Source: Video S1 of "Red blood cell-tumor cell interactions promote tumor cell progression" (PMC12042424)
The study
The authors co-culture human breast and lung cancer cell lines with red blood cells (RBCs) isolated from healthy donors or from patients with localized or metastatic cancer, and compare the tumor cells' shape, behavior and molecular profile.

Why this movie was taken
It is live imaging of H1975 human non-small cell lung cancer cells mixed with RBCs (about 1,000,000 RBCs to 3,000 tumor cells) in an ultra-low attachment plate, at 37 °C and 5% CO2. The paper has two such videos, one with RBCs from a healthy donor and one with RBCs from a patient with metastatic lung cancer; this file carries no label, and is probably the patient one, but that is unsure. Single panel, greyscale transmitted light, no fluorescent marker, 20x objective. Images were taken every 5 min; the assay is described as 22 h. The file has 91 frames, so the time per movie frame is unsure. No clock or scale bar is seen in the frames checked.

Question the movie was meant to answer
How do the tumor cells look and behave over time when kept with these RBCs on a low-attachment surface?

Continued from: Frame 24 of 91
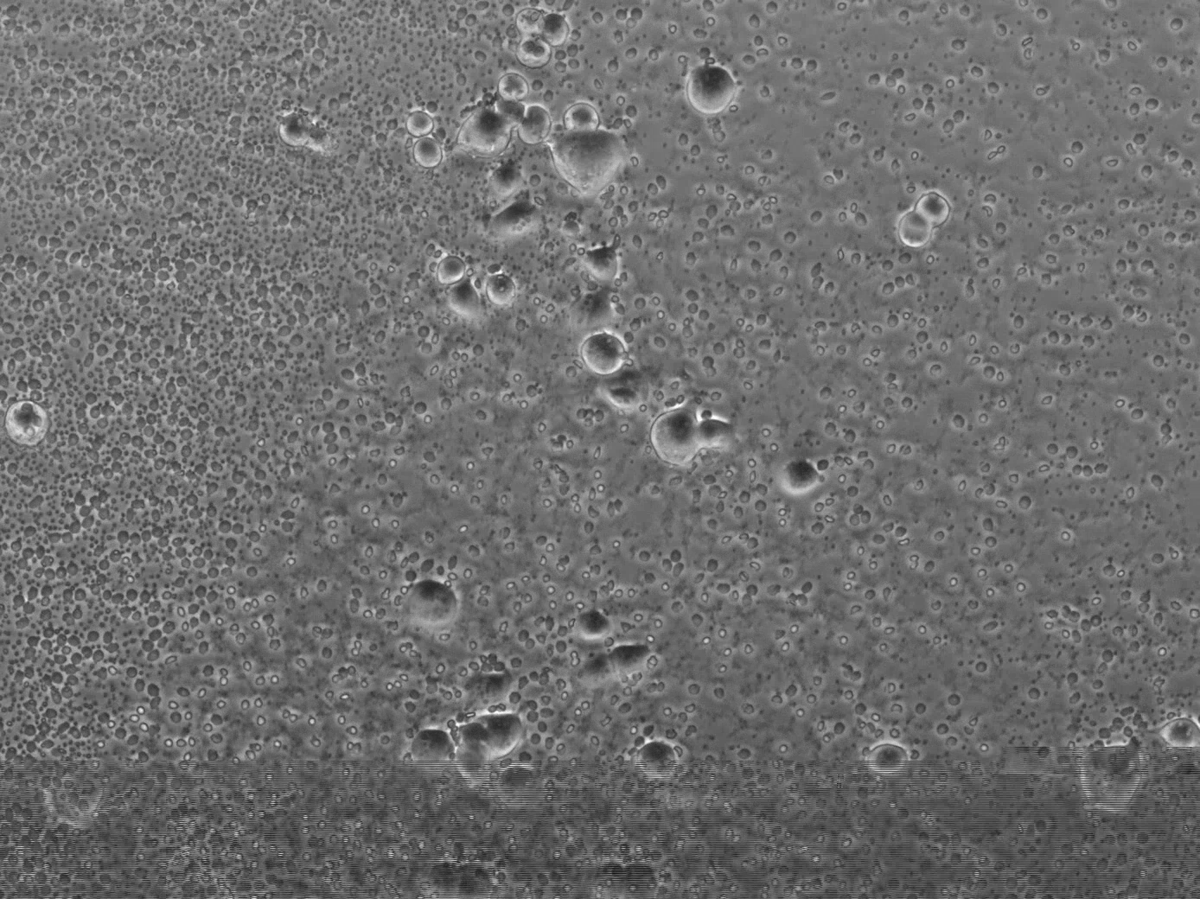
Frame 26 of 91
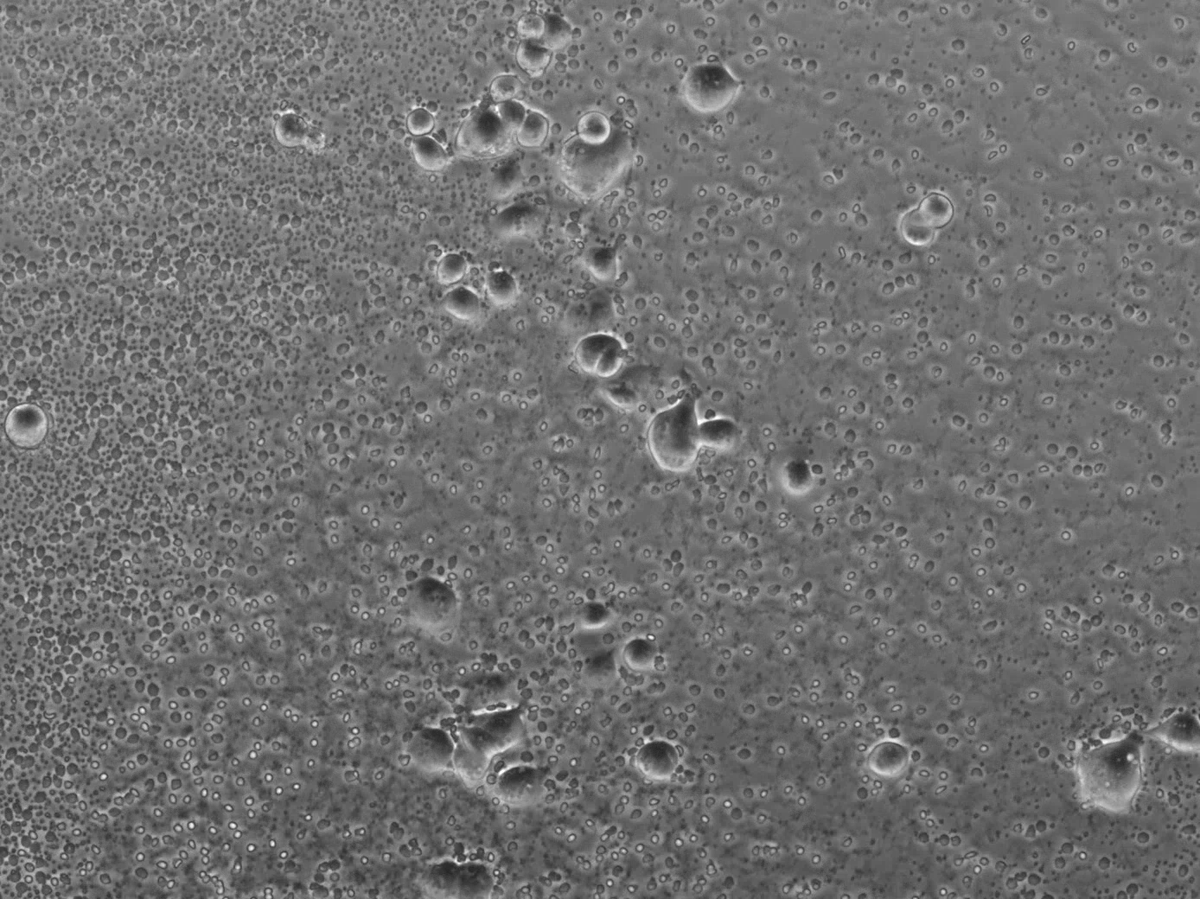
Several tumor cells that were still compact are now being drawn out to points, which shows they have gained something to pull against or are being tugged. The doublet's larger cell changes within two frames from a round outline to a flask with a tapered tip toward red cells above it. The big cell at the sparse edge is angular and shares a pointed corner with its tapering neighbor, with red cells crowded along its upper rim; mixed image rows previously hid much of this cell. The topmost sparse-region single points another way. Sharp tips in different directions suggest actomyosin working against new adhesions, or tension through the carpet and its trapped red cells; no fibers or clear lamellipodia are visible.

Not every cell deforms: the sparse-side pair stays round, and one elongated cell near the lower group becomes a sphere again, so early grip can be lost. The giant cell's small partner moves inward over it without evident uptake.

A straight cleft appears across one chain cell that had stayed a single sphere since joining the chain. Cleavage would fit its sudden start, but a fold or an overlapping neighbor is also possible.

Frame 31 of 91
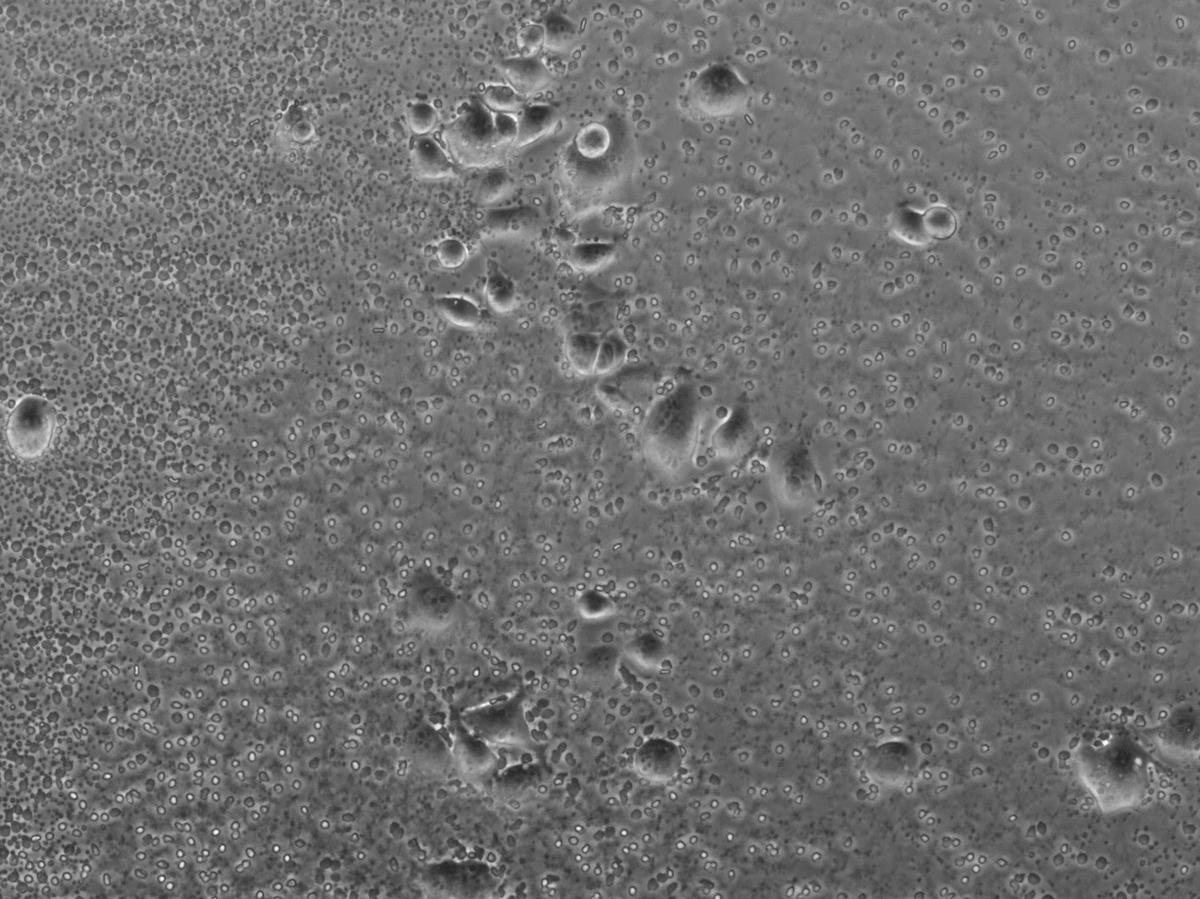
The tumor cells keep flattening onto the new layer, and cells that had stayed round are joining in. As a cell spreads it thins and loses its bright rim, and this happens step by step here: the doublet's larger cell loses its sharp tip and broadens, the single beyond it draws out into a spindle, and one member of the V-shaped trio becomes lens-shaped. Even the lone cell in the dense red cell layer turns oval, although most small dots around it are still separate, so a complete carpet may not be required. Many neighboring red cells hold their places, so this is not the whole layer shifting. Integrins are probably gripping fibrin, fibrinogen or other proteins released or bound by the platelet-like dots, or plasma protein on the plate; none is visible.

Traction would also explain why the doublet's neck opens into a cleft as its partner elongates, although late separation after division is possible. The chain cell with the new cleft is now two flattened parts along a persistent straight interface, so simple overlap looks less likely.

Spreading is uneven: the sphere on the giant cell stays round, and so does one member of the sparse-side pair while its partner flattens.

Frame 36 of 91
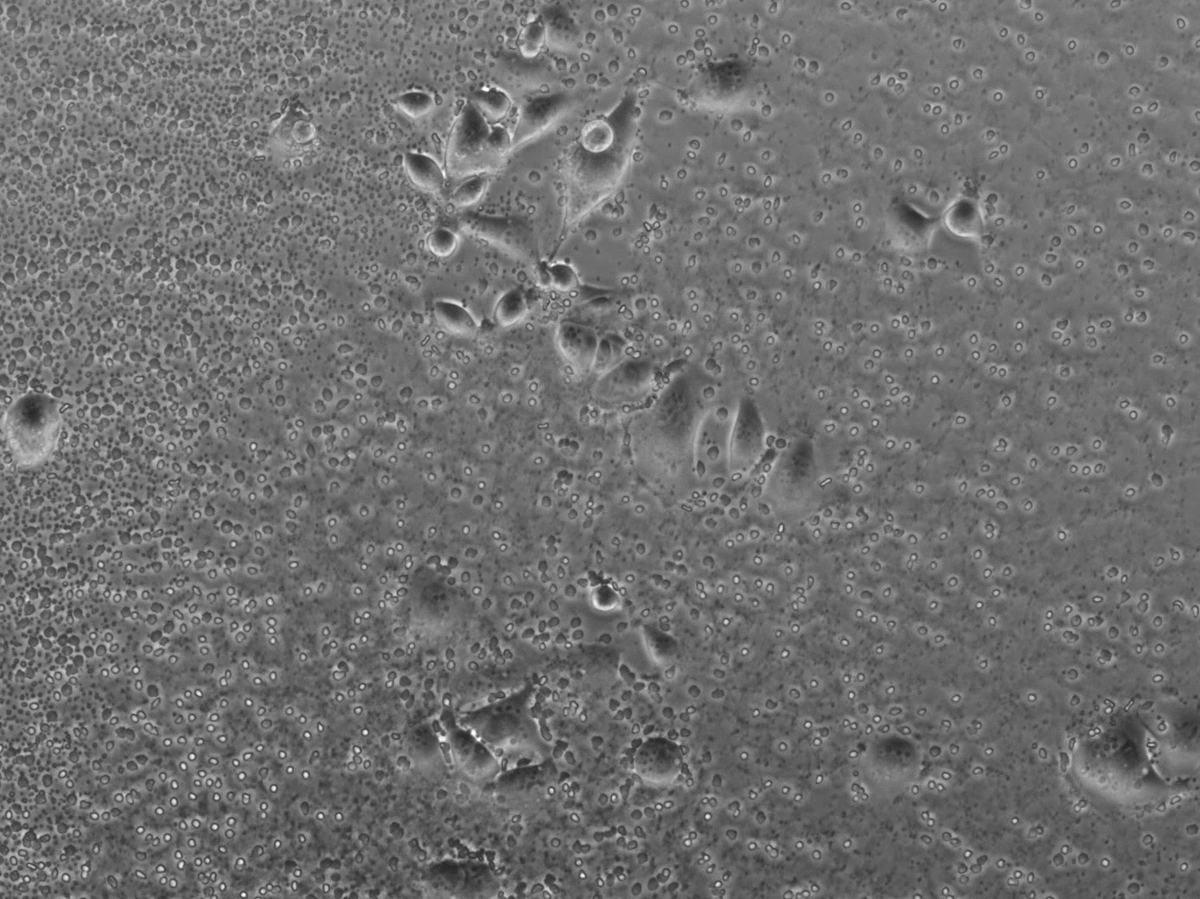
The attached tumor cells are now polarizing and pulling, which suggests that actomyosin traction is acting through grips that can bear load. The giant cell goes from broad to a long spindle: its upper tip extends first, then its lower end narrows into a tail reaching toward the chain. Several cells of the upper rosette also become pointed ovals or spindles. Red cells lying beneath the giant cell bunch beside its tail, and others cluster at neighboring tips, so the tumor cells are probably dragging red cells with the layer that holds them.

Attachment remains uneven and reversible. A lens-shaped cell at the top of the chain shortens into a compact body beside a red cell clump, just where the giant cell's tail arrives, while the lens-shaped trio member keeps its form. The large sparse-edge cell loses its pointed corner and broadens. In the sparse-side pair, the round partner pulls away late, leaving a narrow bridge as it tapers; competing traction fits, though late abscission is possible. The cleft in the doublet persists as its partner lengthens. The sphere on the giant cell stays round and rides with it, probably because it has no grip on the plate.

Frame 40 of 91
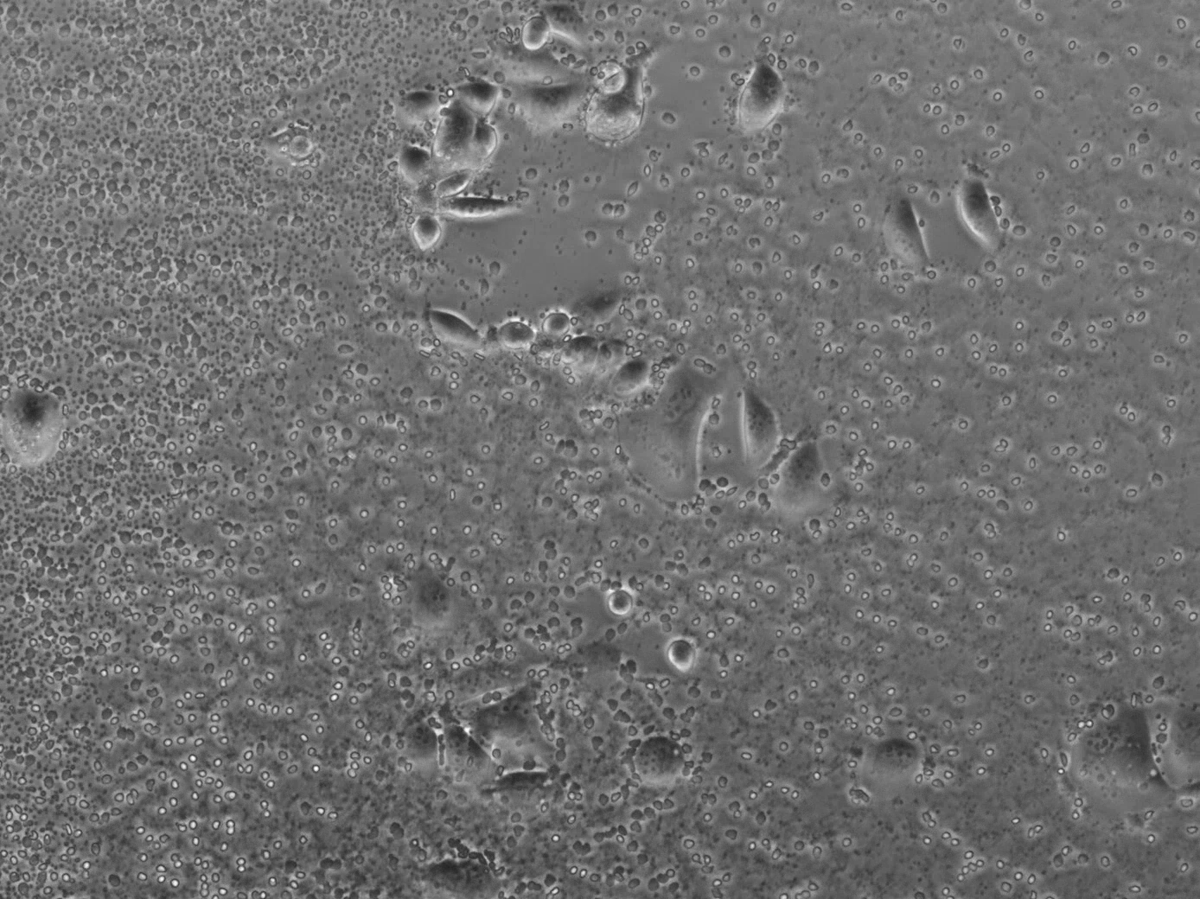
The tumor cells' pulling now appears to exceed what some anchors can hold. The giant cell's tail lets go first and its body recoils upward; next, the triangular cell bridging the rosette and chain loses its lower hold and narrows into a spindle, just as the topmost single abruptly reshapes. A gap then widens, with the rosette bunching on one side and the chain straightening along the other.

The gap is smooth and nearly free of red cells, unlike the grainy layer around it. This suggests the cells grip a thin film, probably plasma protein or fibrin holding red cells, which tears and retracts under load. Smaller smooth gaps separate the doublet and the sparse-side pair, whose bridge breaks early, so I now favor tearing over late division for both.

Two small cells near the lower group round up, consistent with lost grip, while the large sparse-edge cell flattens further. The sphere riding the giant cell shows a line across it: perhaps a metaphase plate, a fold or an overlying red cell.

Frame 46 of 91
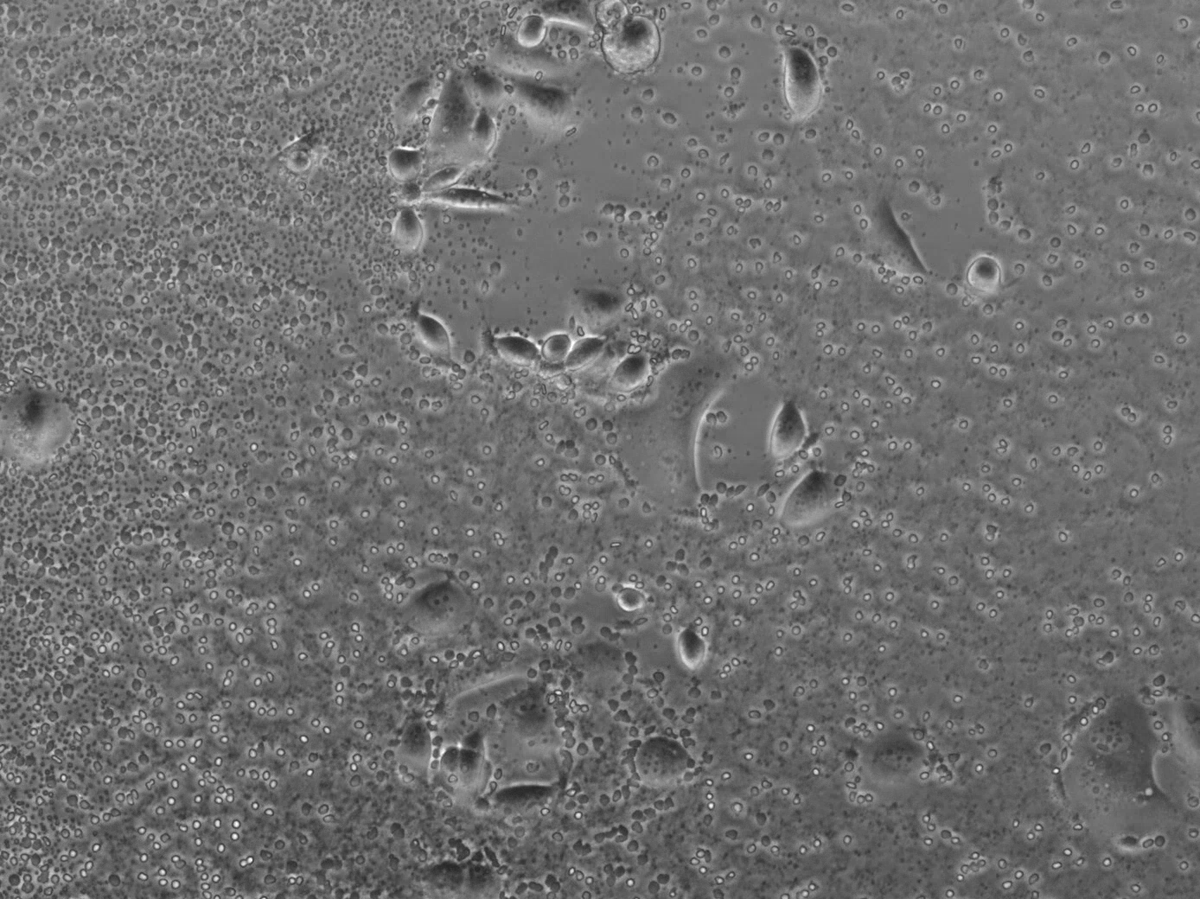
The tumor cells keep loading their anchors, and holds give way one after another while better-anchored cells go on flattening. The clearest release is late: the outer partner of the sparse-side pair shortens, then snaps into a sphere toward its lower end, leaving red cells clumped at its former upper tip. That speed suggests stored actomyosin tension rather than crawling, and its mate thins into a narrow wedge.

The doublet's smaller partner contracts into a teardrop and is carried away with its neighbor. The larger partner stays flat, its edge facing the widening gap a smooth inward arc, as expected of a contractile edge held at both ends. The giant cell shortens and rounds, and the topmost single shifts away from the main gap, supporting continued film retraction. The chain's end spindle shortens and separates late.

Lower down, the large edge cell and parts of the lower group spread further, and one rounded single tapers again, so lost grip can be reversible. The sphere on the giant cell moves partly out of view without visible division.

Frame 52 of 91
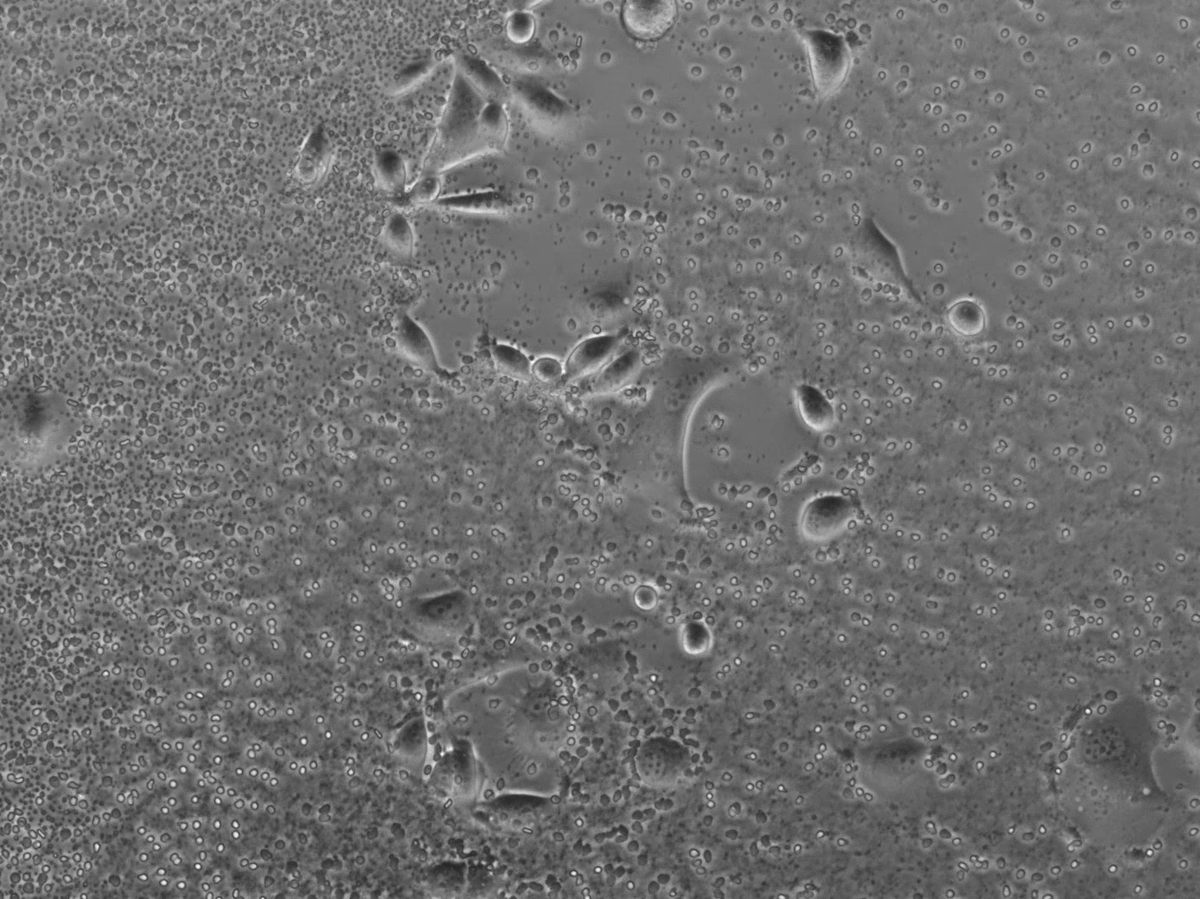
The tumor cells are still pulling, but the load is redistributing: some become tent-like between held corners, while others lose an anchor and contract. Around the doublet's gap, the detached smaller partner and its lower neighbor round further and separate step by step, leaving a red cell clump between them. The larger partner's smooth arc retreats the other way. A few red cells inside the gap scarcely move, so the borders are probably retracting past nearly bare plate.

In the upper rosette, the broad cell sharpens into a triangle with an inward-curved lower edge, and the topmost single also gains corners, both consistent with contractile tension between discrete holds. The lone spindle at the chain's end regains a tail toward the chain, and two chain members lengthen side by side.

The snapped sparse-side cell shifts but stays round, while its wedge-shaped mate broadens. The small single that tapered again in the lower area is round once more, so its new grip was brief. The giant cell partly leaves view, hiding its rider's fate.

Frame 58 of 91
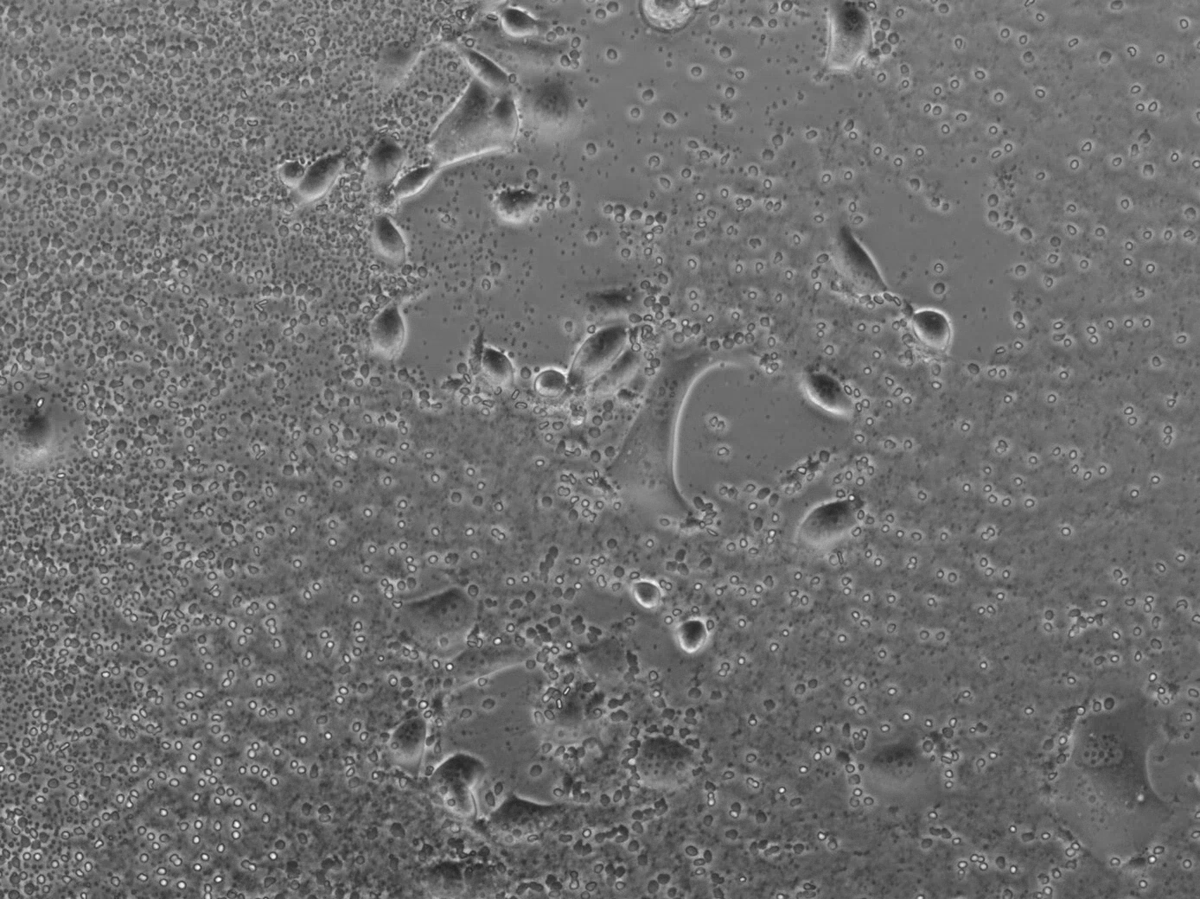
The tumor cells keep testing and losing their grips, and fast release contrasts with slow spreading. The long spindle lying along the lower edge of the rosette lets go of the corner it shared with its neighbors and shortens, within about two frames, into a compact body left inside the gap. The chain's outermost spindle later drops the tail it had regained and recoils into a teardrop, widening the main gap. Both fit stored tension outrunning weak anchors.

The snapped sparse-side cell shows that lost grip can return: it sends a point toward its mate, draws out at both ends, then lets go at the outer end and rounds up closer to the mate. This looks like a failed tug-of-war, with the inner hold probably winning.

The doublet's larger partner endures; late on, its far side also becomes a sharp inward curve, leaving a three-cornered cell stretched between holds. In the lower group, the thinnest, most widely spread cell draws its sheet aside and gathers under a cluster of red cells; a smooth gap clears behind it, while bordering cells broaden. Two upper rosette cells blur, perhaps lifting off the plate.

